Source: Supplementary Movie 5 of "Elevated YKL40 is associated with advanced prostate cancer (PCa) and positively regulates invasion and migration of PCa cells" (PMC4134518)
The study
The authors lower YKL40 with siRNA or overexpress it with a lentivirus in two human prostate cancer lines, LNCaP and its castration-resistant derivative C4-2B, and test migration, invasion and growth in soft agar.

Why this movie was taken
It belongs to the C4-2B monolayer scratch (migration) assay. The text ties Movies 5 and 6 to the siRNA comparison, so this is probably the scrambled-siRNA control or the YKL40-siRNA well, most likely the control; the figure legend orders its panels differently, so an overexpression-series well (RFP control or YKL40) is possible. Confluent cells were treated with mitomycin C to block proliferation, scratched with a 96-pin tool and imaged in an Incucyte at 10×, every 2 h for 48 h. Single greyscale panel, no fluorescence shown. The pale central band is the scratch; the darker side areas are the monolayer, apparently shaded by software (not explained). Clock at lower right, day 0 0:00 to day 2 0:00; scale bar at lower left, value not legible.

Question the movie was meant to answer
What do C4-2B cells do at and within the scratch over two days, and how much of it do they occupy under this condition?

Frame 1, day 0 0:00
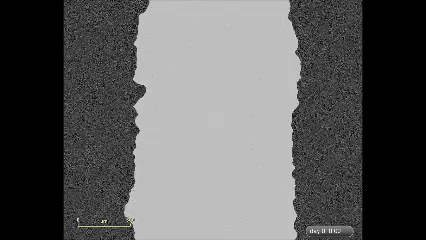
Two facing sheets of C4-2B cells, a castration-resistant prostate cancer line, have just lost the neighbours between them. In a confluent epithelial-type layer, cell-cell contacts restrain movement. From work on other epithelia, cells at a fresh free edge polarise toward the open space: Rac-driven actin extends lamellipodia, integrins form new adhesions, and actomyosin pulls the cell body forward, with followers either held on through cadherin junctions or left behind if cells detach and move singly. Mitomycin C crosslinks DNA and blocks division, so any filling of the gap should come mainly from migration and spreading. The experiment asks whether YKL40, which the cells secrete, sets that motility. In other systems YKL40 couples syndecan-1 to integrin αvβ3, with FAK and ERK signalling shown in endothelial cells (PMC8516773), and in gastric cancer cells it binds CD44 and activates ERK and AKT (PMC6117920). Which treatment this well received is not confirmed.

At time zero the cells have not yet responded. The monolayer ends at two roughly parallel, ragged margins, and the gap takes up about half the field with no obvious cells in it, only sparse specks, probably debris. The lobe on one margin is probably a patch of cells the pin spared, rather than early migration. The shading hides individual cells, so protrusions and junctions cannot be judged within the sheets.

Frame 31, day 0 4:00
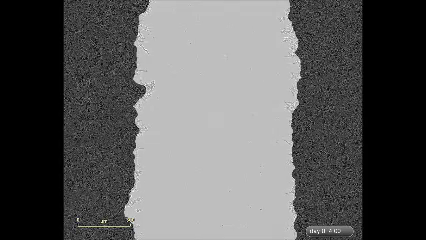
The C4-2B cells at both free edges have begun to enter the gap, within two hours of losing their neighbours. Fine-textured cell material first shows ahead of the cut at the tip of the lobe and along parts of both margins. By four hours it reaches further in and includes thin processes pointing roughly straight across the gap. Cells probably polarise toward open substrate, with actin-driven protrusions gripping through new integrin adhesions; at this resolution a long protrusion and an elongated cell look alike, and spreading may account for much of the gain. With mitomycin C present and so little time elapsed, division is an unlikely source.

The advance is patchy, some stretches barely moving, which suggests that edge cells start individually or in small groups rather than as one sheet. The centre remains empty.

The dark boundary has not moved, so it marks the original cut rather than the current monolayer edge.

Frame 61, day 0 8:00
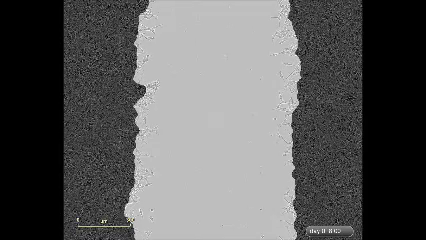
The C4-2B cells have gone from first protrusions to sustained invasion of the gap. Along nearly all of both margins, cell material now reaches further in, the foremost tips covering roughly a sixth of the original gap width, so spreading of the edge cells alone explains the gain less well and whole cells are probably moving. Stretches that had lagged at four hours have joined, suggesting that cells differ in when they start rather than in whether they can move.

The cells advance as thin, branching strands with bare substrate between them, not as a closed sheet. This suggests elongated cells pulling forward with loose contacts to their neighbours, although junctions cannot be resolved. Most strands still point across the gap, probably because cells behind block retreat and open substrate lies ahead.

A few small, rounded bodies lie just ahead of the front, either detached cells or debris. The centre is still uncolonised.

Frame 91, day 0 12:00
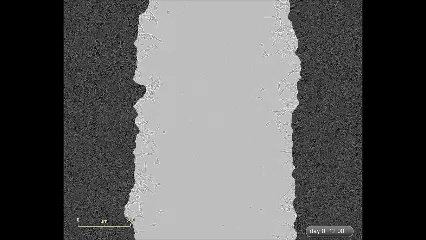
Some C4-2B cells now appear to be leaving both fronts. Opposite the lobe, one small body already stood apart at 10:00, and by 12:00 several sit in the gap with bare substrate behind them, the farthest about a quarter of the original gap width from the cut. On the lobe side, well below the lobe, one of the rounded bodies seen ahead of the front at 8:00 has moved inward by nearly 6% of the gap width in four hours, so it is probably a migrating cell and not debris; another body now sits just off a strand tip below the lobe. These are probably cells that lost contact with followers, though a thin, unresolved tether could remain. Weak or short-lived cadherin junctions would allow this, since actomyosin pulling at the leading end could break the link behind.

The main front gains less than in the previous four hours: tips at the lobe have hardly moved since eight hours, while other stretches of that margin grow denser with branching strands. Followers are probably moving in behind the leaders, with spreading also contributing. Strands change shape every two hours, consistent with cells extending and retracting rather than holding a fixed path. Part of the opposite margin still lags, and the centre remains uncolonised.

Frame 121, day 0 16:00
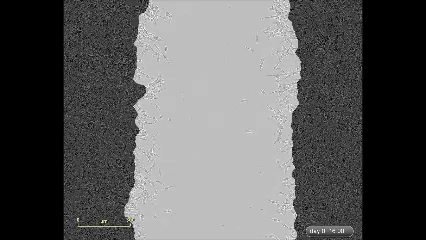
Single C4-2B cells have now clearly broken away and are migrating on their own. Ahead of the margin opposite the lobe, several lone bodies are elongated, and the farthest lie about a third of the original gap width from the cut. If the same cells are matched between time points, two of them each crossed about 7% of that width in the last two hours. Sparse specks deeper in the gap stayed put, so these travellers are unlikely to be debris, and their wide separation from the front makes a hidden tether less likely. On the lobe side, lone bodies keep closer to the front and move more slowly, about 2% of the width in the same two hours for the best-matched one.

Each lone cell probably moves by actin protrusion, turnover of integrin adhesions and rear contraction. Some align across the gap and others along it, suggesting that direction becomes less constrained without neighbours behind.

The main fronts thicken and still advance, reaching about 15% of the gap width on each side, and the cells occupy about 21% of the gap against 15% at 12:00, so detachment does not replace the advance of connected cells. Strands across from the detached cells mostly remain connected, some now slanting, and bare pockets persist behind the tips. Part of the lagging margin now extends thin processes, but the centre is still empty.

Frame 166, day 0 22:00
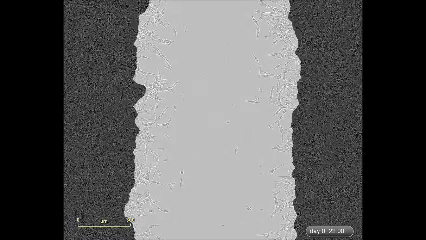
The C4-2B cells that broke away keep migrating, but they now turn instead of heading straight across. Opposite the lobe, the two deepest lone cells, if matched correctly, first moved inward, then mostly along the scratch; the leader is now over 40% of the way across, approaching the midline. This supports the idea that lone cells lose directional bias, probably because protrusions can form on any side once no neighbours crowd the rear.

Detachment continues on the lobe side: a strand tip below the lobe became an isolated body by 18:00, and an elongated cell now lies well ahead of that front. Separation may also be reversible, since a lone cell near the opposite front now touches a strand that reached it, though adhesion cannot be judged.

Meanwhile the stalled lobe front sends out new strands, and the late-starting margin fills with a dense mesh, so followers probably keep entering. Most of the gap's middle remains bare.

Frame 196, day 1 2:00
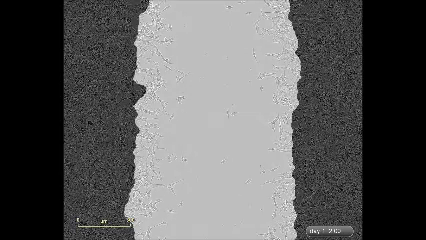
The C4-2B cells now gain ground mainly by shedding cells rather than advancing their fronts. The strand reaching out from the lobe lost its tip: by 0:00 an elongated body lay beyond bare substrate, and by 2:00 two separate bodies sit there, though whether one cell came from elsewhere is unclear. The connected front behind is left shorter, so leader detachment may help explain why the lobe front keeps stalling.

Lone cells keep taking different paths. One from the margin opposite the lobe continues toward the midline, while another travels mostly along the scratch. A third, if matched correctly, rounds up, moves inward and apparently meets the leader near the midline, where a larger body with several processes now sits. That could be brief contact or new adhesion, although one cell spreading would look similar.

A body near the field's edge may have entered from outside it. The fronts remain open meshes and most of the middle is bare.

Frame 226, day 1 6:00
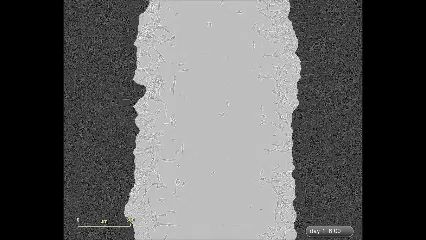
The lone C4-2B cells now show that contact between them does not hold them together. The larger body near the midline has resolved into two compact bodies by 4:00, which elongate and sit further apart by 6:00. Given the earlier meeting, this favours brief contact between two cells over one spreading cell; a division that escaped mitomycin C would look similar but is less likely.

Single cells can also keep a course: if matched correctly, the one near the field's edge and another from the margin opposite the lobe move steadily inward and have both crossed the midline. The idea that isolation removes directional bias was too general, although others still travel along the scratch.

On the lobe side, the forked tip of a lower strand separates by 4:00, continuing the shedding. One cell ahead of the lobe elongates, drifts along and slightly back, and ends beside a strand, possibly rejoining it. Both fronts stay mesh-like and most of the middle is bare.

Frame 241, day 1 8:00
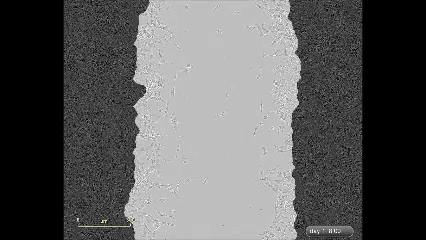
The C4-2B cells keep dispersing, and most of the new detachment is now on the margin opposite the lobe. At least two strand tips there have become isolated bodies, with bare substrate where a connection ran at 6:00, while another strand of the same front reaches further in. Leaders probably keep pulling through weak contacts until the link breaks or the rear retracts.

The two midline bodies are further apart, and one has stretched into a long, thin shape. This strengthens the reading of brief contact between separate cells. One of the two cells that crossed the midline continues inward, but the other, if matched correctly, has turned back to about the midline, so its course was persistent only for some hours.

On the lobe side, cell material now bridges from a lower strand to what had been a detached body, which favours reversible separation, though adhesion cannot be judged. Most of the middle is still bare.

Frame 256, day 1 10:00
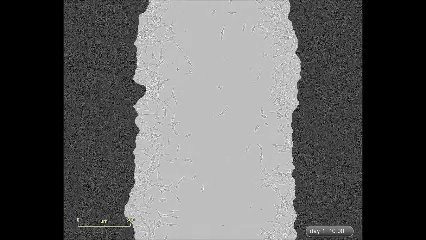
The C4-2B front opposite the lobe sheds again, and cells tend to reorient once free. One strand that reached inward at 8:00 has apparently broken into two separate bodies by 10:00, both now lying along the scratch rather than across it. This fits the earlier idea that neighbours behind a cell help orient it, though matching over two hours is uncertain.

On the lobe side, cells instead line up end to end: a long, thin process or chain now runs from the upper front to where a detached cell sat. Renewed contact is possible, but a single stretched cell would look similar.

The midline pair separates further. One member stays stretched almost in place, probably anchored at both ends, while the other moves on by about 6% of the gap width. Further down, a lone cell becomes more compact and shifts mainly along the scratch. The continuous fronts gain little and most of the middle remains bare.

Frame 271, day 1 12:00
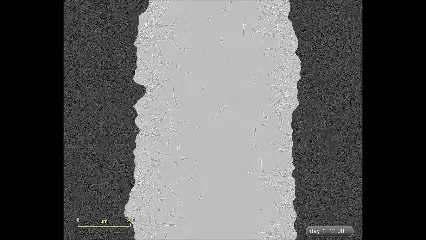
The C4-2B cells keep making and losing contacts, and one link has now failed. The long process or chain from the upper front on the lobe side is gone by 12:00: a shorter branched piece remains near the front, with bare substrate between it and a separate body further in. Either a stretched cell pulled in one end or a weak cell-cell contact broke, so the apparent end-to-end link was temporary.

The midline pair drifts further apart. The stretched member stays in place and becomes straighter and thinner, which supports anchorage at both ends with opposed pulling. The other, if matched correctly, moves back toward the lobe side by about 10% of the gap width, so lone cells can be quick without helping closure.

Opposite the lobe, elongated bodies now form a broken line along the scratch, some probably touching. Beneath the lobe and at its tip, slanting strands lengthen, so that stalled front is active again. Most of the middle remains bare.

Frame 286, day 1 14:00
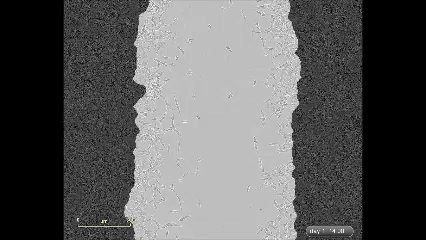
The stretched C4-2B cell near the midline has apparently released one end and pulled itself together. By 14:00 the long, thin body is gone and a compact one sits just beyond its end nearer the margin opposite the lobe, a shift of about 12% of the gap width if it is the same cell. This fits the two-ended anchorage suggested earlier: probably adhesions at one end gave way and actomyosin contraction drew the cell toward the other, so hours of near-standstill can end in one quick displacement.

Its former partner, if matched correctly, keeps heading back toward the lobe side. Opposite the lobe, another lone cell lengthens and travels along the scratch, while the broken line of cells there largely persists.

Well below the lobe, long slanting strands have shortened or split into separate pieces, so the renewed extension on that side was partly temporary. Both fronts gain little overall, and most of the middle stays bare.

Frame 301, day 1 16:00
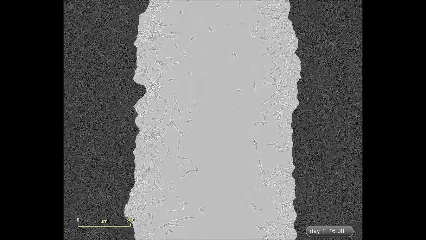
The C4-2B cells on the lobe side extend and shed at once, which suggests that the pull of leading cells still outpaces the hold of contacts behind them. A short strand joined to the lobe at 14:00 has become a separate body just ahead of it, while below it the branched strand has rearranged its fork and grown a longer, straighter limb into the gap. Further down, long slanting strands reach inward again, and scattered bodies have given way to elongated pieces lying nearly end to end. Spreading, new contact or newly arrived cells could each explain that.

Near the midline, two compact lone cells, if matched correctly, each move about 6% of the gap width, mainly toward the margin opposite the lobe. At that margin, new slender processes extend into the gap, and the broken line of cells holds its place, so not all cells disperse. Most of the middle remains bare.

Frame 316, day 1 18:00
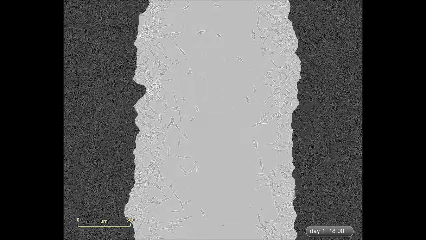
The C4-2B cells keep exchanging contacts, with links breaking at one front while re-forming at the other. On the lobe side, the branched piece loses its connection to the lobe front and its longer limb shortens, leaving a separate body beyond the tip, so last interval's extension was partly temporary. Just above the lobe, longer slanting strands replace scattered pieces and the mesh thickens, probably through follower entry and spreading.

Opposite the lobe, a short isolated body now appears as part of a longer strand reaching back to the margin. This again favours reversible separation, though an arriving follower that merely touches it would look the same.

Lone cells remain the fastest movers. If matched correctly, two from the lobe side move about 6% of the gap width, one reaching the midline, while a midline cell elongates and continues toward the opposite margin. The broken line there persists. Most of the middle is still bare, so this motility disperses cells more than it closes the scratch.

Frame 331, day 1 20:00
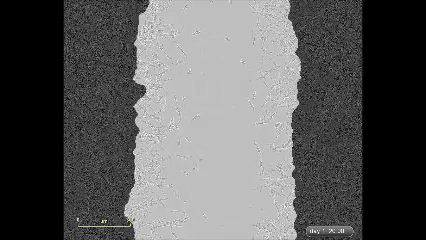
The C4-2B cells are associating end to end for now, while followers fill gaps in the fronts. Opposite the lobe, two bodies in the broken line along the scratch now form an almost continuous thread, and two lone cells higher up have come close to touching. Ahead of the lobe, two compact lone cells seen at 18:00 are replaced by a single body about one and a half times as long as either, probably the two in tip-to-tip contact. Such contact probably arises when stretched cells extend along the same axis, though one cell lengthening could close the same gap, and earlier links did not last.

Along the margin opposite the lobe, a sparsely occupied stretch now holds curved, denser strands, probably from follower entry and spreading, since division should be blocked.

On the lobe side, the branched body below the lobe loses its longer limb again, while strands above the lobe meet at a new point.

Lone cells still diverge: if matched correctly, one near the midline moves about 5% of the gap width toward the opposite margin, while another shifts slightly back toward the lobe-side strands. Much of the centre remains bare.

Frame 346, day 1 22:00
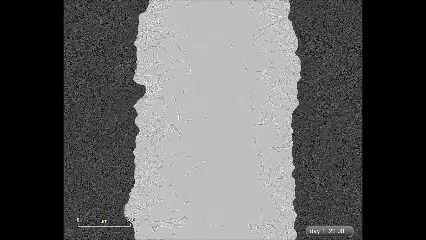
The end-to-end links between C4-2B cells prove short-lived again. The near-continuous thread opposite the lobe now has a gap, with a short upper piece separate from a longer lower one; either a weak contact failed or a stretched cell shortened. On the lobe side, the strands that had met above the lobe no longer do, yet just beyond them a lone cell has lengthened toward the tip of a long strand, so links probably form where stretched cells happen to align.

The branched body below the lobe is replaced by a longer diagonal piece pointing into the gap, probably through reorientation or joining of a nearby lone cell. Ahead of the lobe, the elongated body that replaced two lone cells gives way to two smaller ones, the inner about 6% of the gap width nearer the midline. Two bodies, then one, then two again favours cells that met and parted over one cell stretching between two adhesion sites, though matching is uncertain. The fronts stay mesh-like and most of the centre is bare.

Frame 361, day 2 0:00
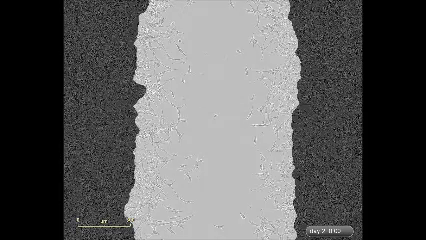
The C4-2B cells end the two days still dispersing, with the scratch open. Below the lobe, separate elongated pieces now form a nearly continuous curved thread running back to the front and enclosing a bare pocket. Stretched cells probably met end to end, although lengthening of one cell could also bridge the gap. Further down, the long diagonal piece has given way to several short bodies, so linking and separation still occur side by side.

If matched correctly, one lone cell moves about 6% of the gap width to reach the midline, and another nears the margin opposite the lobe by a smaller step. The lower part of the thread at that margin shortens.

The connected meshwork typically reaches a little under 30% of the gap width on the lobe side and about 23% opposite, with outlying cells beyond. Cell material covers about 40% of the gap in all but only about 3% of its central third, no more than eight hours earlier. Migration continued, but weak cohesion and wandering probably limited closure; with division blocked, few new cells could fill behind. Any effect of YKL40 requires the matched well.

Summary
Two C4-2B sheets lost their neighbours at the scratch and responded by invading open substrate, probably through actin protrusion, integrin adhesion and actomyosin contraction. The gap began empty apart from specks (day 0 0:00). Processes entered within 2 to 4 hours, and by 8:00 strands advanced along nearly all of both margins. The first bodies stood apart from the fronts by 8:00 to 10:00, and clear single cells migrated ahead by 16:00, when the foremost strands reached roughly a fifth of the way in from each side.

Over the remaining 32 hours the fronts grew denser and kept advancing, but more slowly: the typical connected front went from about 15% of the gap width to 29% on the lobe side and from about 14% to 23% opposite, probably through follower entry and spreading. Strands shed cells, and links formed and broke; lone cells turned, travelled along the scratch or went back, and a few crossed the midline (day 1 6:00). Mitomycin C should make division a minor source. Loose cohesion probably let leaders escape without drawing the sheet behind them. At day 2 0:00 the scratch remained open.

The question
The movie answers this partly. C4-2B cells invade from both edges as branching strands and shed single cells, rather than closing the gap as a sheet (day 0 16:00, day 1 8:00, day 1 16:00). Measured by image texture, they cover about 12% of the gap at 8:00, 21% at 16:00, 27% at 24 hours and 39% at 48 hours (34 to 42% depending on threshold), with only about 3% of the central third occupied. In the companion C4-2B well of Movie 6, whose scratch started about 12% narrower, the same measure gives about 65% overall and 30% of the central third, so the closure here is not the limit of this cell line. Junctions, division, death and signalling cannot be seen, cell matching over 2 hours is uncertain, and neither well's treatment is confirmed, so this movie alone cannot show what YKL40 does, nor that it is the control.

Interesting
First, many outlying cells lie along the scratch (day 1 8:00, day 1 16:00). Between day 1 8:00 and 18:00, 17 of 28 elongated isolated bodies lay within 30 degrees of its axis, where random orientation predicts about 9, though the same cells recur and cells pointing across more often stay joined to a front and escape the count. Lost neighbour guidance could explain this, or the pin may have scored the substrate. The alignment is fairly clear, its cause uncertain. Comparing pin scratches with removable inserts on unmarked plastic would separate these.

Second, cells seem to meet and part within hours (day 1 2:00 to 4:00, day 1 10:00 to 12:00, day 1 18:00 to 22:00). Cadherin contacts may be too weak to resist traction, or contact may actively repel: PC-3 prostate cancer cells move apart after touching through EphA, Vav2 and RhoA, which helps them disperse (PMC4058079). Single stretched cells could mimic links. I am moderately sure that links are brief, not of the cause. Membrane and nuclear labels with cadherin reporters, imaged every few minutes with and without EphA2/EphA4 knockdown, would test it.

Third, a lone cell comes close to the midline by day 0 22:00, yet the central third is no fuller at day 2 0:00 than at day 1 16:00. Cells may turn back, perhaps toward secreted cues, or detach and die. The sparse centre is clear, the reason speculative. Nuclear tracking with a death dye, and conditioned-medium gradients, would distinguish these.

